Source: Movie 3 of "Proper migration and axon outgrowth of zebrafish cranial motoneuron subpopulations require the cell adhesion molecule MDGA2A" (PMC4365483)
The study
The authors examine what MDGA2A, a cell adhesion molecule of the immunoglobulin superfamily, does in cranial motoneuron development. They lower its level by injecting antisense morpholinos into one- to four-cell Islet1-GFP embryos, then image the living embryos by digital scanned laser light sheet microscopy.

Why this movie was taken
To follow the facial nerve (nVII) over time with and without normal MDGA2A. Left panel: wild type. Middle and right panels: apparently two MDGA2A knockdown embryos (the available caption is cut off here). White signal is GFP driven by the islet1 promoter, which marks cranial motoneurons and their axons, plus some cranial sensory neurons and other cells; it does not show MDGA2A itself. Frames are deconvolved maximum projections of image stacks, 16 min apart, from the period 24–36 h post fertilization; the exact time of the first frame is not printed. Scale bar probably 20 µm, as in the matching figure.

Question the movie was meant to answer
How does the facial nerve develop over this period, and does it differ when MDGA2A is reduced?

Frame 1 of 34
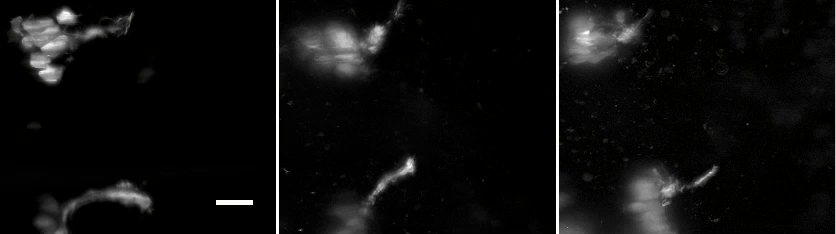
Cranial motoneurons in the hindbrain are sending their first axons out toward the pharyngeal arches, where they will innervate jaw and gill-cover muscles. Islet1-driven GFP fills somata and axons alike. The upper group of packed cell bodies with a short nerve is probably trigeminal, and the lower nerve, arching away from a fainter cell group, is probably the facial nerve (nVII). In zebrafish, facial motoneurons are known to arise in rhombomere 4 and migrate caudally while their axons leave near their birthplace. Their growth cones steer by guidance cues and by adhesion to neighbouring axons and substrate, which also holds axons together in a bundle. MDGA2A could act in any of these steps, so the knockdown tests whether the nerve still extends, bundles and reaches its targets.

Outgrowth has already begun in all three embryos. The wild-type facial axons form a thick, curved bundle with a broad, irregular end, suggesting several growth cones advancing together. In both presumed knockdowns the nerve is a thinner, shorter single process, consistent with fewer or delayed axons. Slight differences in age or viewing angle could give the same picture, and blurred somata there prevent cell counts, so growth over time must decide.

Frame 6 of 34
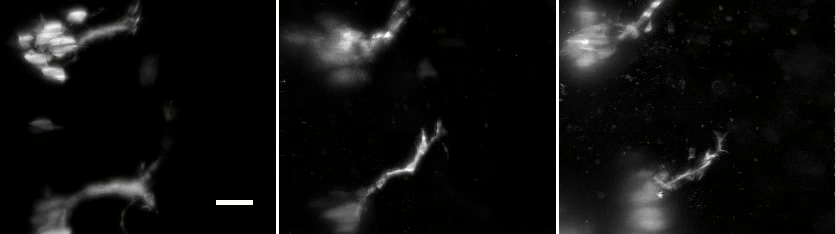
Facial axons in the wild type have moved from advancing together to choosing separate paths. Over these 80 minutes the thick bundle lengthens little: its blunt end bends caudally until frame 4, then draws back roughly 10 µm, while a faint, thin process that starts as a stub at frame 2 gains roughly 40 µm toward the trigeminal side. This process ends in a swelling, so it is probably a pioneer axon led by its growth cone, with few axons behind it yet. Another fine process leaves the bundle's underside at frame 3 and has run caudally out of the field by frame 4.

Both presumed knockdown nerves also advance, so MDGA2A reduction has not blocked elongation. The middle one gains about 25 µm and splits near its tip. The right one first turns laterally, gaining about 15 µm by frame 3, then gives up that heading for the trigeminal side by frame 6, ending in a spiky tip as an exploring growth cone would. Each remains thin, which still fits fewer axons or delay.

In the wild type, a lone cell between the two nuclei brightens and tapers into a short process, probably a later-born trigeminal motoneuron accumulating GFP. The trigeminal nerve beside it tightens into a more compact bundle, consistent with axons adhering to one another.

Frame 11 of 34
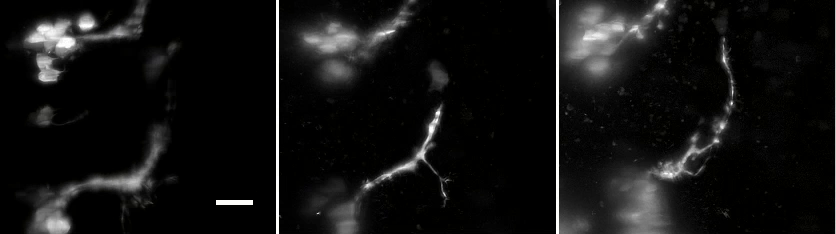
In the wild type, facial axons now follow the pioneer's route. The thick part of the nerve turns at the bend and advances roughly 30 µm along it while the thin leading process moves farther ahead, as expected if followers adhere to an established axon. The bundle's former caudal end dwindles to a tuft of short, fine processes at the bend, probably growth cones or filopodia still sampling the other direction. The lone cell between the nuclei is now a small cluster, with a curved, axon-like process about 20 µm long.

The knockdown nerves diverge. The middle one advances until frame 8, then its tip pulls back about 10 µm, while a side branch at the bend, only a short spur at frame 8, grows to about 30 µm. The right one gains roughly 50 µm, mostly after frame 8, so slow elongation alone no longer explains its thinness. Its proximal strands separate around a gap behind bright, spiky processes, probably later growth cones. This loosening could reflect weaker axon–axon adhesion, but out-of-focus wild-type axons might hide similar gaps.

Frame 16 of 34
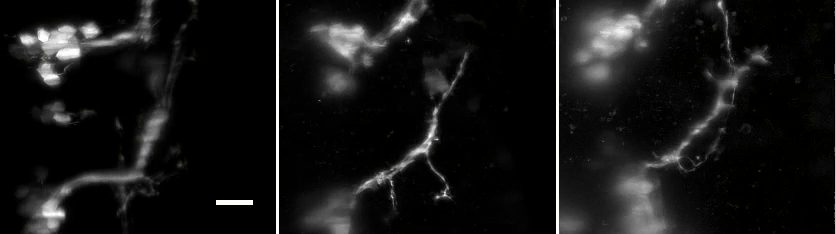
Follower axons now thicken the nerve in the right knockdown. While its pioneer leaves the field by frame 13, a broad, many-pronged front advances roughly 40 µm, so the earlier thinness probably reflected partly late followers rather than their absence. These axons take a straighter route than the pioneer, whose proximal strand stays looped to one side. Where the two meet, some processes cross it and spread to both sides, as expected if growth cones adhere weakly to the pioneer, although a local choice point could do the same. In the same embryo the trigeminal cell bodies begin to shift outward along their own nerve, by about 7 µm, leaving a cell behind.

The middle knockdown's main branch has recovered from its pullback and gained about 30 µm. Its side branch stalls with a forked tip, while a new branch sprouts nearer the hindbrain from frame 14.

In the wild type, a second thin axon runs near-parallel to the pioneer from about frame 13, and both pass alongside the trigeminal nerve while the thick bundle fills in behind. Fine processes at the bend lengthen away from it, and a thin strand extends rostrally from the proximal nerve by frame 16. The trigeminal cluster stays compact.

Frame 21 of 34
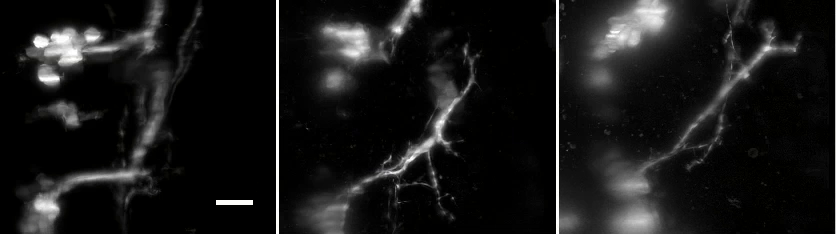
Follower axons are now filling in the middle knockdown's main branch, as they did earlier in the wild type. A thick, bright front moves from the old bend along the pioneer to a group of faintly labelled, probably non-neuronal cells, then sends processes sideways from frame 20, as growth cones do at a choice point. The pioneer tip advances until frame 19, then loses about 15 µm and becomes branched. Its side branches persist and are joined by a crossing process, so the nerve keeps an arbor on that side.

In the right knockdown, followers gain roughly 20 µm, and their broad front resolves into a straight, compact bundle with a forked tip. The pioneer's loop shrinks to a side branch. This compaction weakens the idea of a general failure of axon–axon adhesion. The trigeminal somata beside it move another 12 µm or so outward and string out along their nerve, which drift does not explain, because the left-behind cell stays put.

Wild-type axons widen the distal nerve into several parallel strands beside the trigeminal nerve, and the thick bundle reaches its own faintly labelled cells. Near the hindbrain all three trunks now have similar widths, about 4–5 µm. Width does not count axons, but the knockdowns' early thinness now looks more like delay than a lasting lack.

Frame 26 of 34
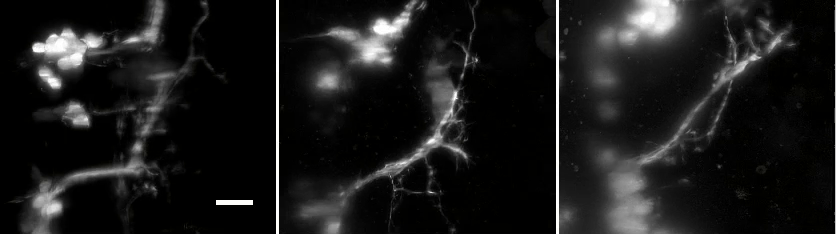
Facial axons in all three embryos are switching from simple extension to branching near their targets, while growth cones test and discard routes. The thick wild-type bundle now ends brightly at its faintly labelled cells, whereas a few leading axons run on and put out a side branch beyond the trigeminal nerve; it starts as a stub at frame 22 and reaches about 20 µm by frame 25. The small cluster between the nuclei has stretched a faint process to within a few micrometres of the facial bundle.

In the middle knockdown, the pioneer recovers, dips again at frame 23 and leaves the field by frame 26. At its bend, fine processes curl into a loop, become a spiky mesh, then leave one straighter outward branch by frame 26, probably as some contacts are stabilised and others withdrawn. Since wild-type axons branch too, branching alone cannot be attributed to MDGA2A loss; the denser collaterals here are more suggestive.

The right knockdown's front hardly advances but spreads from a fork into several prongs, so its axons bundle along the trunk yet separate at the front, possibly as normal target-area branching.

Trigeminal somata now move outward in both knockdowns, by about 14 µm in the middle one and 9 µm in the right, and leave scattered cells behind. The wild-type cluster stays compact, so cell-body position is a second candidate effect of MDGA2A reduction.

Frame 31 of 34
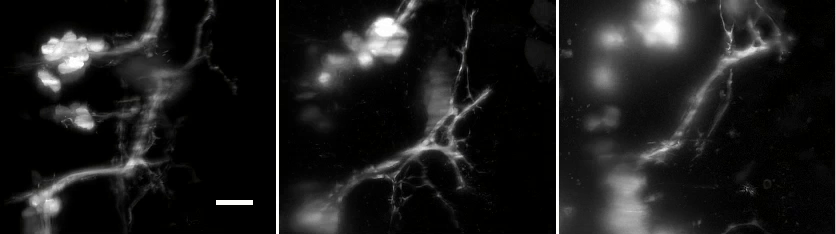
Followers in the middle knockdown are leaving the pioneer's path. From frame 28 a thick branch emerges distal to the bend, angles away from the faintly labelled cells and is roughly 25 µm long by frame 31, briefly forking at frame 30. A fine process descending from the pioneer meets its tip at frame 29, so the two routes probably exchange contacts rather than grow independently. The pioneer stretch beyond the branch is now thinner and joins the trunk through a small mesh, so a choice point is probably sending axons, or new branches of them, to a second territory. Collaterals at the bend lengthen into a bushy arbor. This embryo's trigeminal somata, after moving outward, condense into a tight mass at the start of their nerve with stragglers behind.

The right knockdown's front stalls while its prongs grow into arching branches. Its trunk looks broader, probably from added axons, although blur contributes. Short spiky processes gather near the hindbrain exit, perhaps from late axons, and the side strand persists.

Wild-type axons keep their main route, extend the distal side branch by about 5 µm and spread more fine processes from the bend. This weakens the earlier suggestion that bend collaterals mark MDGA2A loss; their extent and the divided trunk remain the difference to test.

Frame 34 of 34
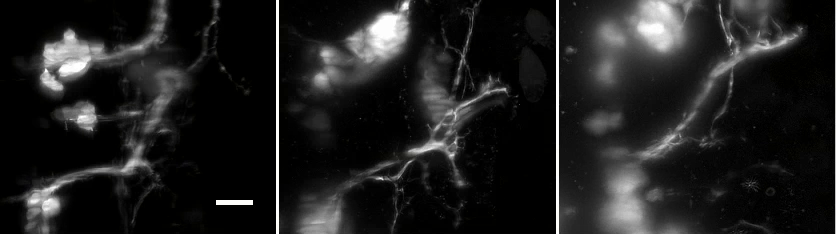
Facial axons are now pruning weak side contacts while strengthening selected branches, in knockdown and wild type alike. In the middle knockdown, the thin crossing process that has linked two collaterals since about frame 19 is lost by frame 33, while the long arching collateral at the bend persists. The branch leaving the pioneer's path gains about 10 µm and ends in a spiky front, as regrouped growth cones would; movement during the last stack makes it look broader than it is. The right knockdown's front, stalled earlier, advances roughly 10 µm as a tapered bundle. Its side strand meets fine processes from near the hindbrain exit at frame 33, perhaps stabilised by contact.

Wild-type bend processes thin out to mainly one, running caudally, and the distal side branch gains about 5 µm. The cluster between the nuclei is probably the posterior trigeminal group, since zebrafish trigeminal motoneurons lie in rhombomeres 2 and 3 (PMC8265374). Its parallel processes still end just short of the facial bundle, with little advance since frame 26.

MDGA2A reduction therefore does not block outgrowth or pruning here. Delayed thickening, altered branching and the outward shift of trigeminal somata remain the candidate defects, but three embryos, differing in view and focus, cannot establish the cause.

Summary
Facial motoneurons build their nerve in stages: pioneer growth cones explore a route, followers thicken it, and side contacts are then kept or withdrawn. Axons are already growing out in all three embryos at 0 h. By 1 h 20 min (frame 6), the wild-type bundle has withdrawn part of a caudal turn and sent a thin pioneer toward the trigeminal side. Followers fill this route by 2 h 40 min (frame 11) and form several parallel strands by 5 h 20 min (frame 21). The knockdown nerves begin thinner. Followers thicken the right one by about 4 h (frame 16) and the middle one by 5 h 20 min, when trunk widths near the hindbrain resemble wild type. Branching near presumed targets is prominent by 6 h 40 min (frame 26). By 8 h 48 min (frame 34), the thick wild-type bundle ends at faintly labelled cells while a few axons run on with a modest side branch. The middle knockdown trunk divides and carries collaterals, and the right trunk runs straight to a branched front. Meanwhile trigeminal cell bodies shift outward in both knockdowns. Adhesion and guidance cues probably shape these choices, but the GFP shows cells and axons, not those molecules.

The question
The movie answers partly. It shows clearly that the facial nerve develops through pioneer extension, follower recruitment and branch selection. MDGA2A reduction does not block these steps: both knockdown nerves elongate (frames 1–11) and thicken (frames 16–21). Their trunks start thinner (about 3–4 µm against 5–6 µm at frames 1–6) but are about 4–5 µm wide, like wild type, by frame 21, which fits delayed more than permanently reduced outgrowth. Their layout still differs. The middle nerve is heavily branched and divided by frame 34, and the right one takes a straighter route with a persistent side strand (frames 21–34). Wild-type axons also stall and branch at the bend before most processes withdraw, the behaviour the movie's own legend describes, so the difference is in extent and persistence. The two knockdowns differ from each other, and view, focus and age may differ, so cause remains unproven.

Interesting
First, followers do not simply copy pioneers. In the middle knockdown, a thick branch leaves the pioneer's path after frame 28, and in the right one followers take a straighter course by frame 21. In the wild type, too, most followers stop at faintly labelled cells that the leading axons pass. Separate target preferences could explain all three; weak adhesion to the pioneer might add to it in the knockdowns. The divergence is clear, the cause is uncertain; sparse two-colour labelling and pioneer ablation in both genotypes would test it.

Second, trigeminal cell bodies move out along their nerve in the knockdowns, about 35 µm in the right embryo, mostly in frames 11–31, and nearly 20 µm in the middle one, mostly in frames 21–26, leaving cells behind. The wild-type cluster moves only about 12 µm and keeps its distance from the nerve's bend, so tissue shift explains that. The study's separate trigeminal movie shows the same contrast. Weaker anchoring of somata in the hindbrain could cause it. I am confident of the movement, not of the mechanism; rescue with morpholino-resistant mgda2a-type RNA and mosaic knockdown would show whether MDGA2A acts in these cells.

Third, the small wild-type group between the nuclei, probably posterior trigeminal, sends processes to near the facial bundle by about frame 26 and barely farther by frame 34. They may use it as a substrate or merely pass at another depth. I am moderately sure of the approach, not of contact; photoconverting these cells and examining single optical planes would decide.

